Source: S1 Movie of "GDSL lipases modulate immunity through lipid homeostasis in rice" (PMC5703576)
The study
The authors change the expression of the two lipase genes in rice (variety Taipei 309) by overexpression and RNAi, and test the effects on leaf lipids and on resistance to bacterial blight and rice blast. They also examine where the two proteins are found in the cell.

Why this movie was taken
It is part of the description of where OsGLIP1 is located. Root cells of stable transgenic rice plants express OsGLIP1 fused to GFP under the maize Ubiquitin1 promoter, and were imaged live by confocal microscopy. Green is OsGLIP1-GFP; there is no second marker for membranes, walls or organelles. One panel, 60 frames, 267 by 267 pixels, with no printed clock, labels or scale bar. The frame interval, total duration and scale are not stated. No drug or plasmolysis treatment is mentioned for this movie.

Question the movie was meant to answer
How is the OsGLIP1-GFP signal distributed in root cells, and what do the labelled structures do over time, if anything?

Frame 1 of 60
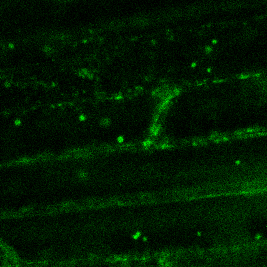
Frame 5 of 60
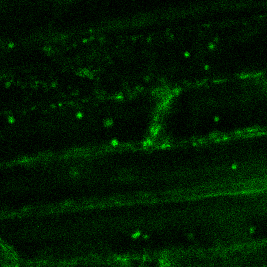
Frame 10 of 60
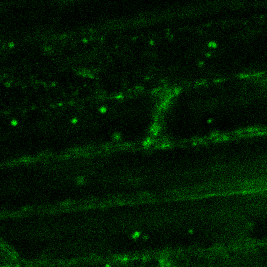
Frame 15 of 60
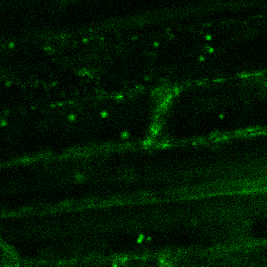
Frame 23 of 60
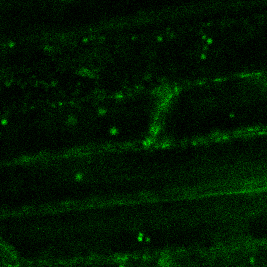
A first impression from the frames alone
OsGLIP1-GFP bodies wander like free particles across the cell interior, possibly inside the vacuole. Seen: separate bodies reverse, cross the dark interior, sharpen and blur in depth, and move independently of near neighbours, while the borders hold still. Established: plant lipid droplets and other organelles in cytoplasm often move directionally on actin, and lipid droplets can enter vacuoles by lipophagy. Inference: a low-drag, track-free space such as the vacuole lumen would explain the motion. If so, part of the OsGLIP1-GFP pool has left the cytoplasm, by lipophagy or as an overexpression product. Thin cytoplasm with weak streaming is the main alternative.

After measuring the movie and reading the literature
Lipase-labelled bodies jiggle freely, possibly inside vacuoles
In one movie of rice root cells, 16 of 18 tracked moving bodies carrying the lipase OsGLIP1 drift at random like grains in a liquid, not like cargo on tracks; they may float in the vacuole and not in the cytoplasm where the paper places them, but no vacuole marker was used.

First, what is missing: the claim that these bodies are in the vacuole needs a tonoplast marker, and the claim that the cells are healthy needs a viability test. Neither exists here, and this is one movie of one field with no clock or scale.

What is seen is clear. OsGLIP1-GFP forms a pool along the cell borders that does not move (profile correlation 0.91-0.94 after 30 frames), and round bodies in the dark interior that never rest. I corrected drift and bleaching and tracked the bodies. In 16 of 18 tracks, over five cells, displacement grows with time as in a random walk; directed motion is excluded in all 18. Pooled over 15 tracks the exponent is 1.02 (CI 0.95-1.09). Steps are uncorrelated, equal along and across the cell, and Gaussian, and neighbours move independently. The two exceptions form a confined cluster in the bottom cell.

So 'highly mobile', the paper's phrase for this movie, is right, but the motion here is diffusion and the movie is not evidence for vesicle trafficking of these bodies. Border bodies, and slower processes, are outside this statement.

Where they diffuse is inference. The cytosolic version of the protein leaves the middle of similar root cells dark, filling only a thin rim and the nuclei, and the bodies wander in that middle. I put vacuole lumen at about 60%. Several results go against it: only 6 of 18 tracks show large focus changes, and all upper-cell and right-cell tracks stay nearly in focus; some long tracks level off at long times; plasmolysed cells have a dark centre; Fig 9B shows few interior bodies; and Fig 8E shows many bodies along the sides. A cytoplasmic pocket with weak streaming, or stressed cells with stopped actin, remain possible; nothing in the field streams. The expected slower motion of larger bodies is only a trend.

Lipophagy is untested. Nile Red overlap allows lipid content, but I identified no entry into a vacuole, and the signal peptide alone gives similar puncta, so an overexpressed secretory fusion is as good a source.

The nearest work I opened is PMC6901504: in Arabidopsis roots, vesicles start Brownian motion inside the vacuole, used there as evidence of location. Lipid droplets inside vacuoles are also known (PMC10663143). What is left is a new case: measured free diffusion of OsGLIP1-GFP bodies in untreated rice root cells, with a possible vacuolar location that I did not find reported.

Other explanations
1. Cytoplasmic layer or pocket above or below the section, weak streaming (about 22%). For: S5, Fig 8E, small focus change in 12 of 18 tracks, the authors' reading. Against: free diffusion far from the rim, no axial bias, 6 tracks with large focus change. 2. Stressed or dying cells, actin stopped or tonoplast lost (about 15%). For: no streaming anywhere, static borders for 60 frames. Against: only that cell outlines stay sharp and fixed, which is weak; no viability stain. 3. Actin/myosin transport or continuous trafficking of these bodies (under 3%): excluded in 18 of 18 tracks at this frame rate; lipid droplets in pollen tubes do move on actomyosin (PMC10346980). 4. Noise, drift, false linking or splicing (under 1%).

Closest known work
Nearest: PMC6901504 (opened). Arabidopsis root and BY-2 cells; vesicles and GFP-ATG8a bodies begin Brownian motion once in the vacuole, and this is used as evidence of vacuolar location. Same kind of motion and logic, also root cells; differs by starvation plus protease inhibitor, a tonoplast marker, and different cargo. Left as new: quantified free diffusion of OsGLIP1-GFP bodies in untreated rice root, and the possible location. Others: PMC10663143 (opened), lipid droplets enter the vacuole in Arabidopsis seedlings, shown by tonoplast marker and EM; no motion analysis in passages read. PMC10346980 (opened), pollen-tube lipid droplets driven by actomyosin. PMC7352260 (opened), rice tonoplast marker; fewer vacuole compartments in elongating and mature root cells. PMC13377104 (opened), phospholipases reaching the Arabidopsis vacuole lumen. PMC8880598 (opened), GDSL review; passages read give no vacuolar OsGLIP1. PMC4895713 (not opened, abstract): lipid droplets diffuse actively in fungal cytoplasm, so diffusion does not prove a vacuole.

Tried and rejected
Stokes-Einstein size test: raw trend, not robust. Depth excursions as a general property: failed, 6 of 18 only. Absolute viscosity: impossible without clock and scale. Streaming or common flow: none found. MSD of border spots as static control: unreliable because of link jitter, replaced by kymographs. Lipophagy entry: none by eye in frames viewed, not systematically searched.

